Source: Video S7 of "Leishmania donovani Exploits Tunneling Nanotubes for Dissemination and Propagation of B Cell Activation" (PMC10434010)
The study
The authors expose purified mouse splenic B cells to amastigotes of L. donovani (strain LV9), the parasite form that lives in mammalian hosts, and study how cells and parasites interact, using live imaging, confocal microscopy and flow cytometry.

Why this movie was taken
It is one of a pair comparing the two main splenic B cell subsets. This one should show follicular B cells (CD21 low, CD23 high) with amastigotes; the companion movie shows marginal zone B cells (CD21 high). Live cells in culture, one panel, red and green fluorescence over a grey transmitted-light image. Green is probably the parasite, labelled with the membrane dye PKH67 as elsewhere in the paper. Red outlines the cells, but the text does not name the red marker for this movie. Mouse genotype, frame interval, total duration and scale are not stated for this movie.

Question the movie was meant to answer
How do follicular B cells behave in the presence of the parasite, in cell shape, surface and contacts with parasites and with each other?

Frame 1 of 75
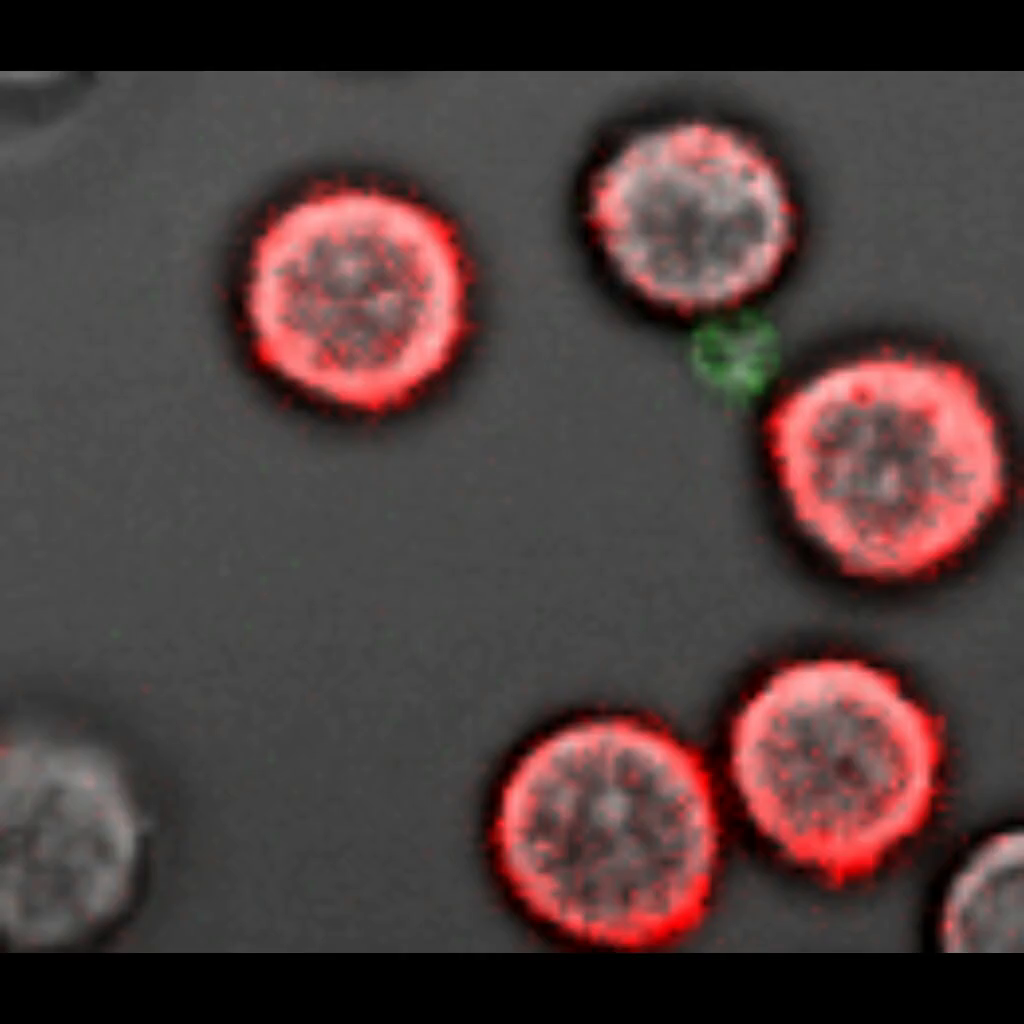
These are follicular B cells, the recirculating splenic subset that normally scans for antigen with its B cell receptor and then seeks T cell help. They have been placed in culture with *L. donovani* amastigotes, the small, round form without an emergent flagellum that in mammals lives mainly inside macrophages. B cells are not professional phagocytes, although naive follicular B cells can engulf 1 and 3 µm beads coated with antibody to their receptor [PMC6123646]. The experiment therefore asks what contact with a parasite does to them: whether they grip it, ruffle or spread, engulf it, or cluster with one another.

At the start the B cells look resting. They are round, separate or at most closely paired, and show no clear uropod or lamellipodium, only slight surface unevenness. The unidentified cell marker forms a broad rim around a darker centre, which fits surface membrane, perhaps with the thin cytoplasm around a large lymphocyte nucleus. Its level varies: the cell nearest the parasite carries about a third of its neighbours' signal, and a cell at the edge of the field almost none. These cells may differ in marker density or labelling, or the unlabelled one may not be a B cell.

A single amastigote, probably carrying PKH67 in its membrane, lies between two B cells, touching or nearly touching the more weakly labelled one and close to the other. Neither cell has visibly cupped around it or concentrated marker toward it, so adhesion cannot yet be told from chance proximity.

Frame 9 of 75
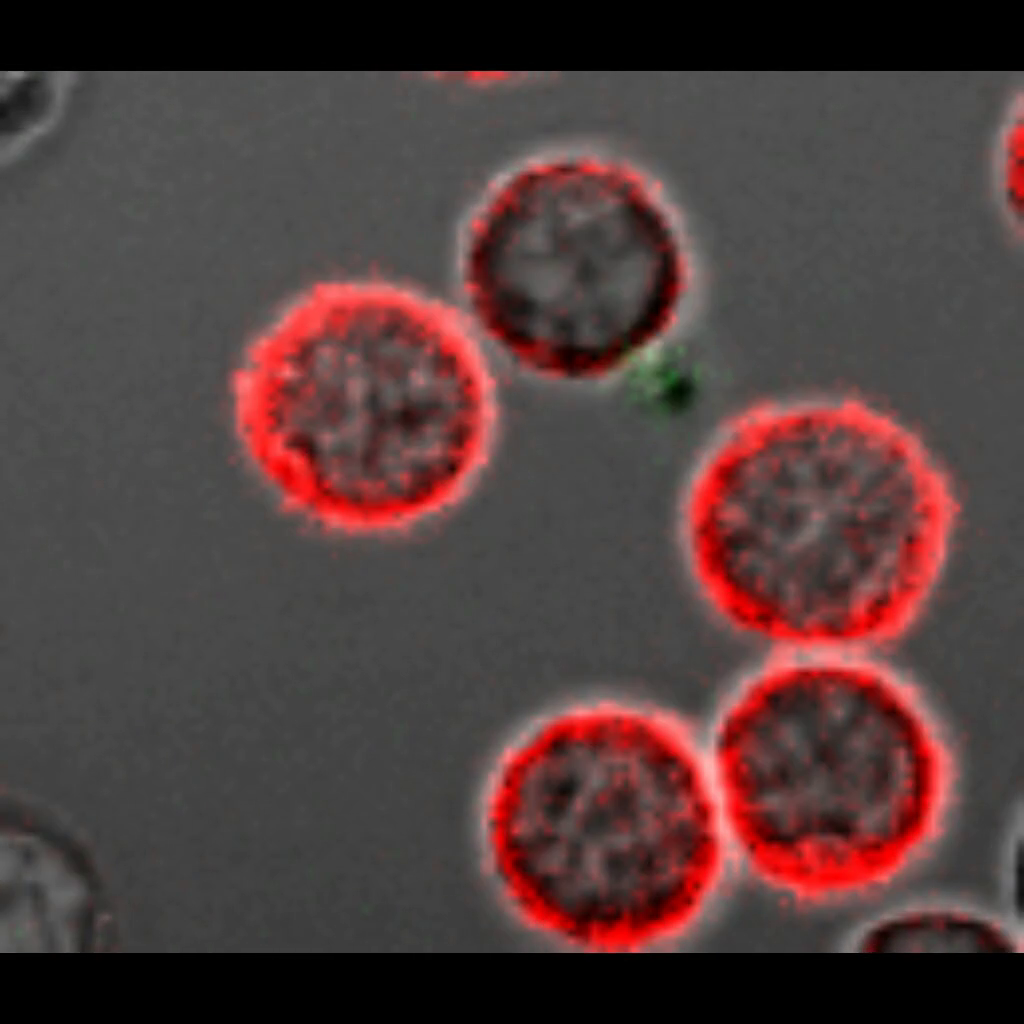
The amastigote stays with one follicular B cell while several B cells drift into contact. The weakly labelled B cell moves toward its neighbour until their edges meet or nearly meet, and the parasite travels with it, keeping the same distance while shifting about 20° around its rim. The other B cell beside the parasite moves away and meets one of the lower pair, and the pair itself closes a narrow gap until its rims abut. The parasite's shared movement with the weakly labelled cell favours real adhesion over chance proximity, though the receptor involved cannot be identified.

Apart from closing up, the lower pair barely moves while the others travel in different directions, so uniform drift does not explain these meetings. The cells stay round, without a leading edge or uropod, so they may be rolling or carried by local currents and then held by surface adhesion, rather than crawling. A focus shift midway accounts for the apparent swelling, sharper rims and changed look of the parasite; neither B cell activation nor uptake is evident.

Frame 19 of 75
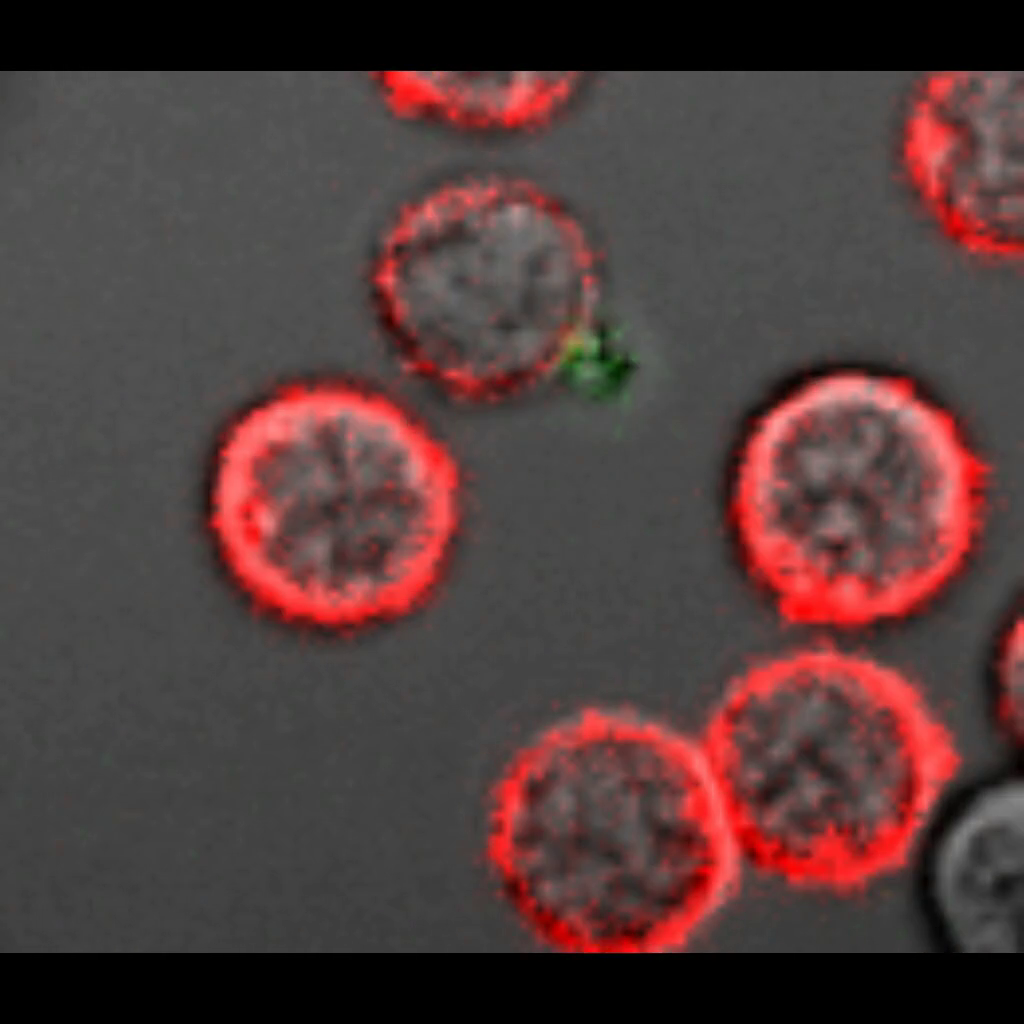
The amastigote stays bound to the weakly labelled B cell while contacts between B cells prove less durable. The parasite moves with its host cell and swings about 40° up the rim, then about half that distance back. The texture inside the host turns by nearly the same angles each way, so the cell is rolling to and fro with the parasite fixed at one adhesive patch rather than sliding. Parasite and B cell marker signals abut and slightly overlap there, but the membrane forms no cup, so this is surface attachment, not uptake.

The weakly labelled cell and its neighbour separate slightly, and the cell that had met the lower pair detaches. Only the lower pair stays joined, so its adhesion is probably firmer.

Several strongly labelled B cells show small, short-lived surface bumps, and the neighbour's marker band is broader on the side away from the parasite for much of the interval. This may reflect modest cortical or membrane remodelling, but focus is changing, and no cell polarises or directs a protrusion at the parasite.

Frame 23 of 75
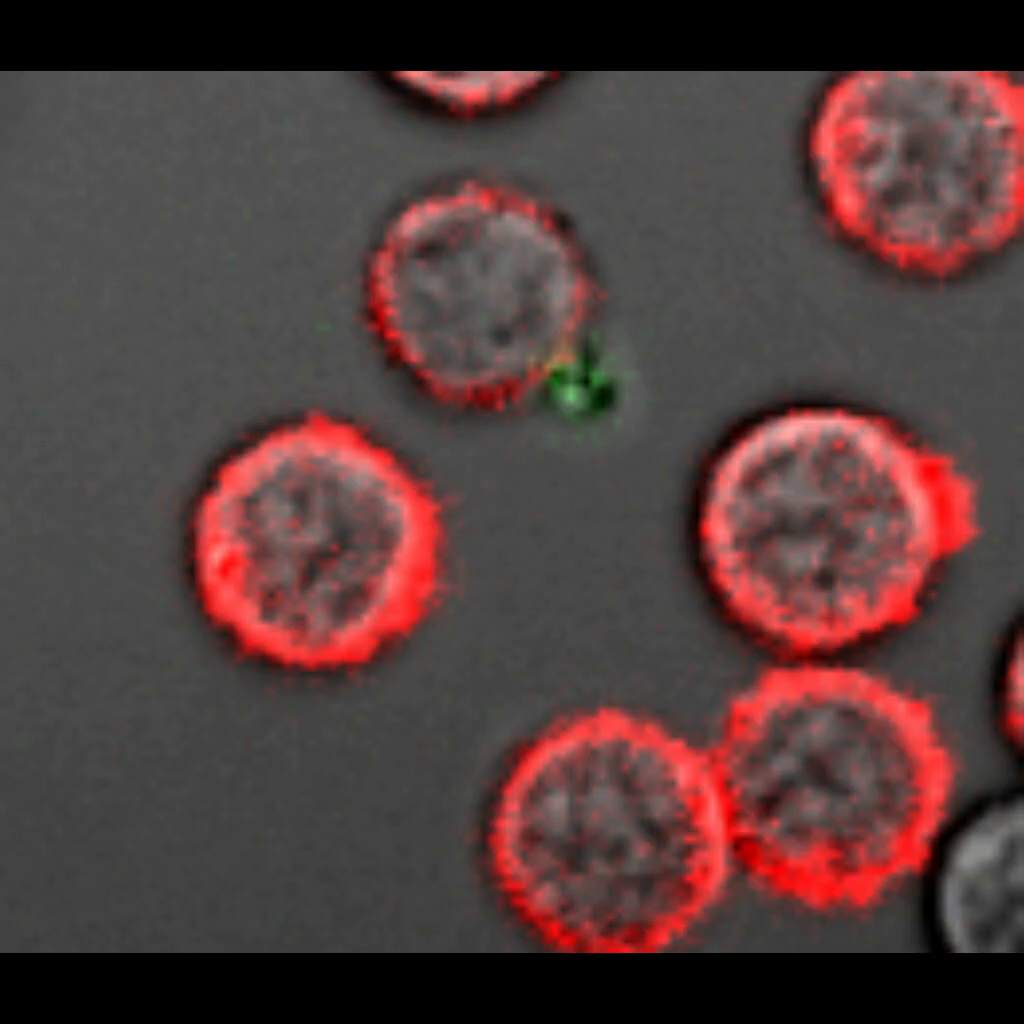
The follicular B cell that had detached from the lower pair is now remodelling its surface. A marker-rich bulge on the side facing its lower neighbour flattens, while a small bump on its flank broadens and becomes a distinct, blunt projection by the end. The rest of the cell stays round, so this is a local change that focus alone would not easily produce. It is probably an actin-driven ruffle that stacks folded membrane and so concentrates marker, although a bleb or early uropod is possible. It points away from the amastigote and the cell is not touching the parasite, so contact cannot be its direct trigger.

This cell briefly touches its lower neighbour again through a small marker-rich point, then a narrow gap returns. The weakly labelled cell's neighbour likewise approaches it and retreats, supporting weak, reversible B cell contacts.

The amastigote stays attached to the weakly labelled cell, shifting slightly down its rim, still without a cup or uptake.

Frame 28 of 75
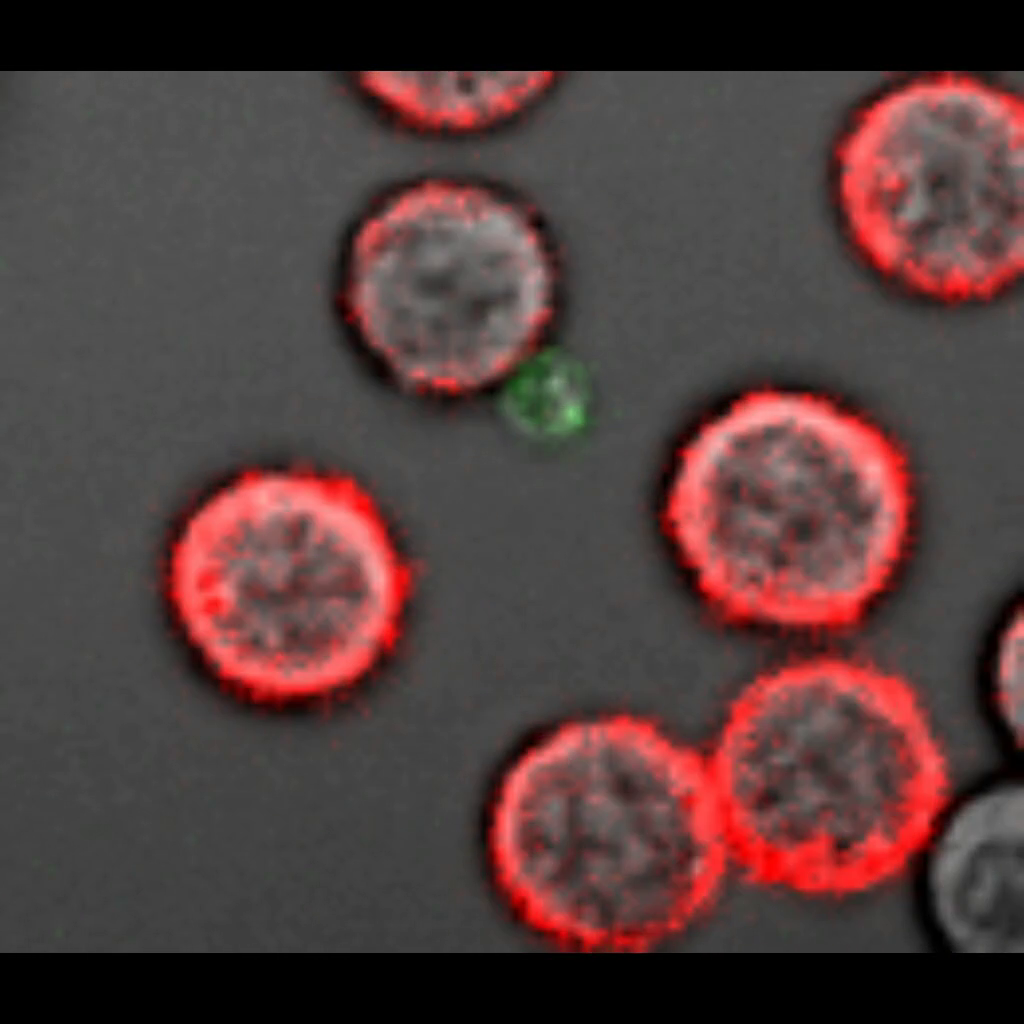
The follicular B cell takes back its blunt projection within a few frames: it is still prominent at first, then broadens and flattens, and the flank is smooth by the end. Such a quick return argues against the early uropod I suggested and fits a transient ruffle or bleb being drawn back into the cortex, although the cell turning it out of the focal plane is possible. Before and during this retraction the cell presses against its lower neighbour again, then separates, leaving a slightly flattened, small-cornered edge where they met. The lower pair stays joined.

The weakly labelled cell's neighbour comes near it and backs off. A compact marker-rich spot just inside the neighbour's rim shifts by roughly 30° around the cell as its interior texture turns the same way, so this cell is rolling too and the spot travels with it; it could be an endosome or a membrane fold.

The amastigote stays bound to the weakly labelled cell, rocking down its flank and back as both shift, still outside the rim and uncupped, so attachment has not progressed to visible uptake.

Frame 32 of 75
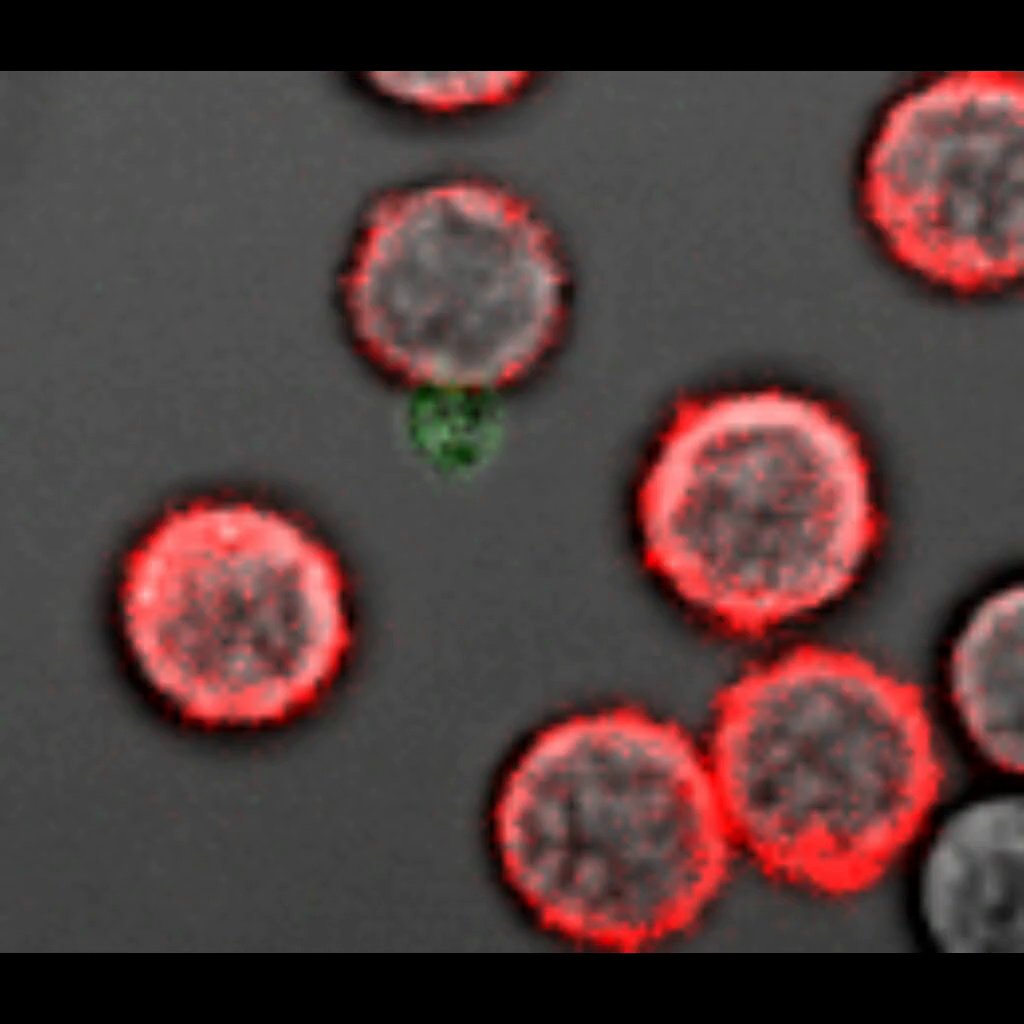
The weakly labelled follicular B cell rolls with the amastigote fixed to its surface. The parasite swings about 45° from the cell's lower flank to its underside while the cell barely travels. The texture of the cell's interior turns by almost the same angle, and a small marker-rich patch on the rim advances in the same direction, keeping a similar spacing until it fades. That favours rotation of the whole cell over the parasite sliding along the membrane, and suggests a lasting adhesive patch. The parasite still projects fully from the rim, with no cup or marker build-up at the contact.

The weakly labelled cell's neighbour drifts away after its small flank point flattens. The cell that had retracted its projection moves off from its lower neighbour and then returns, ending no closer. A small bump moves around its rim, and the cell turns too little for rotation to explain this, so a travelling ruffle is more likely.

In the joined lower pair, one B cell keeps a marker-rich patch that swells into a blunt bulge. This may be folded membrane or an early cap, but the parasite is not touching it.

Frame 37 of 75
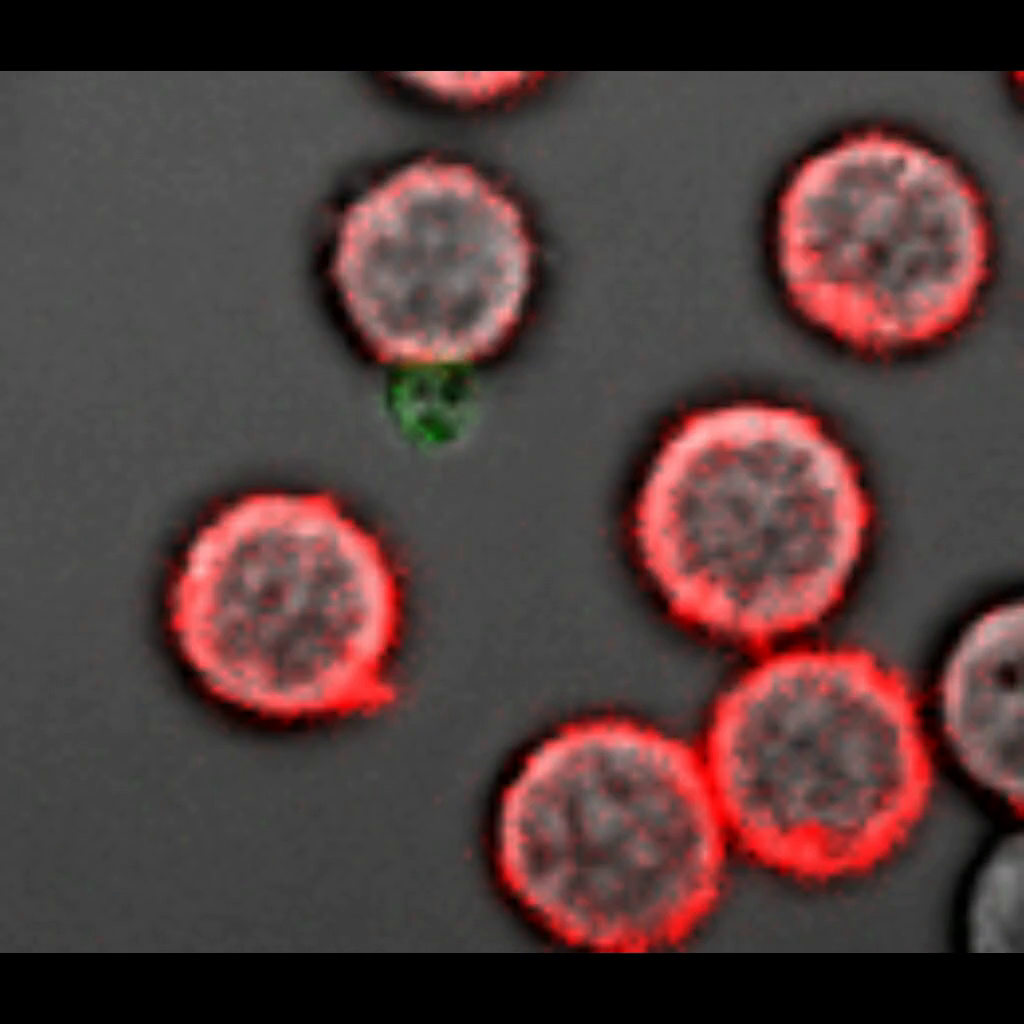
The follicular B cells keep making small surface projections at sites away from the parasite, which suggests spontaneous cortical activity rather than a response aimed at the amastigote; a resting mouse B cell line likewise forms ruffles without antigen [PMC11502673]. The weakly labelled cell's former neighbour, which is drifting back toward the group, raises a low bump that sharpens into a marker-rich point. It faces away from the amastigote and touches nothing, so it is probably a small actin-supported ruffle or an early uropod.

The cell above the joined pair forms a similar point toward its lower neighbour. The two touch, part or nearly part, then meet again through a narrow marker-rich bridge, so these projections may act as brief adhesive tethers. In the pair, the blunt bulge sinks back into a round outline while its marker patch remains, which fits folded membrane better than a growing protrusion.

The amastigote stays at the underside of the weakly labelled cell as both shift, so rolling has largely paused while adhesion holds. Both look slightly smaller, probably from focus, and no cup forms.

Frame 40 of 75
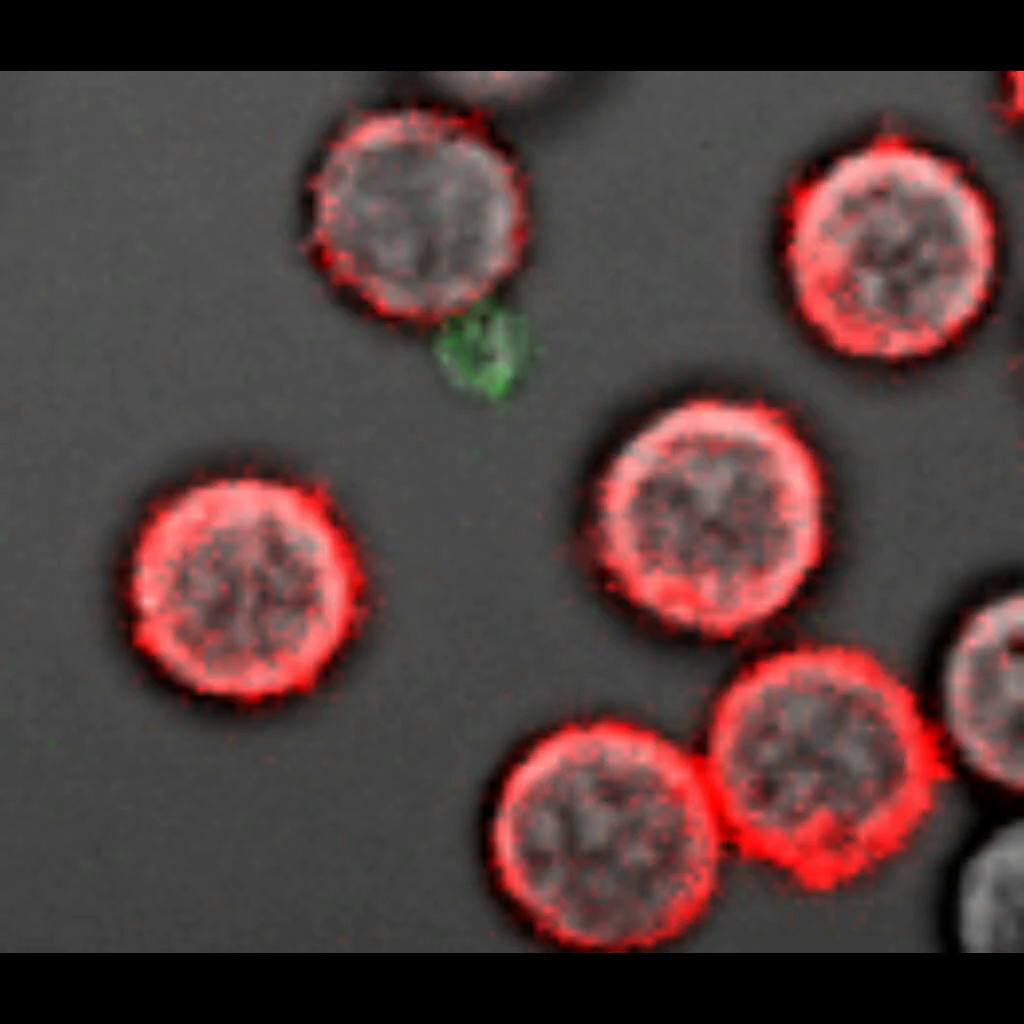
The follicular B cells' surface projections are proving short-lived, while the amastigote's attachment outlasts them. The isolated cell below the parasite draws in its sharp point within about two frames, then raises a bump on its flank that has almost flattened by the end. This argues against the early uropod I suggested and favours brief, probably actin-driven, ruffling, with some contribution from rotation possible.

The narrow bridge above the joined pair is lost almost at once and a gap remains, so that tether was weak. In the pair, the B cell with the persistent marker patch bulges again at that site and extends a marker-rich point toward its other neighbour. Recurrence at one place suggests a local reserve of folded membrane or an active patch of cortex.

The weakly labelled cell shifts away from the group, carrying the amastigote, which swings from its underside to its lower flank. Rolling has probably resumed around a small adhesive contact. The parasite still protrudes fully, without a cup or visible uptake.

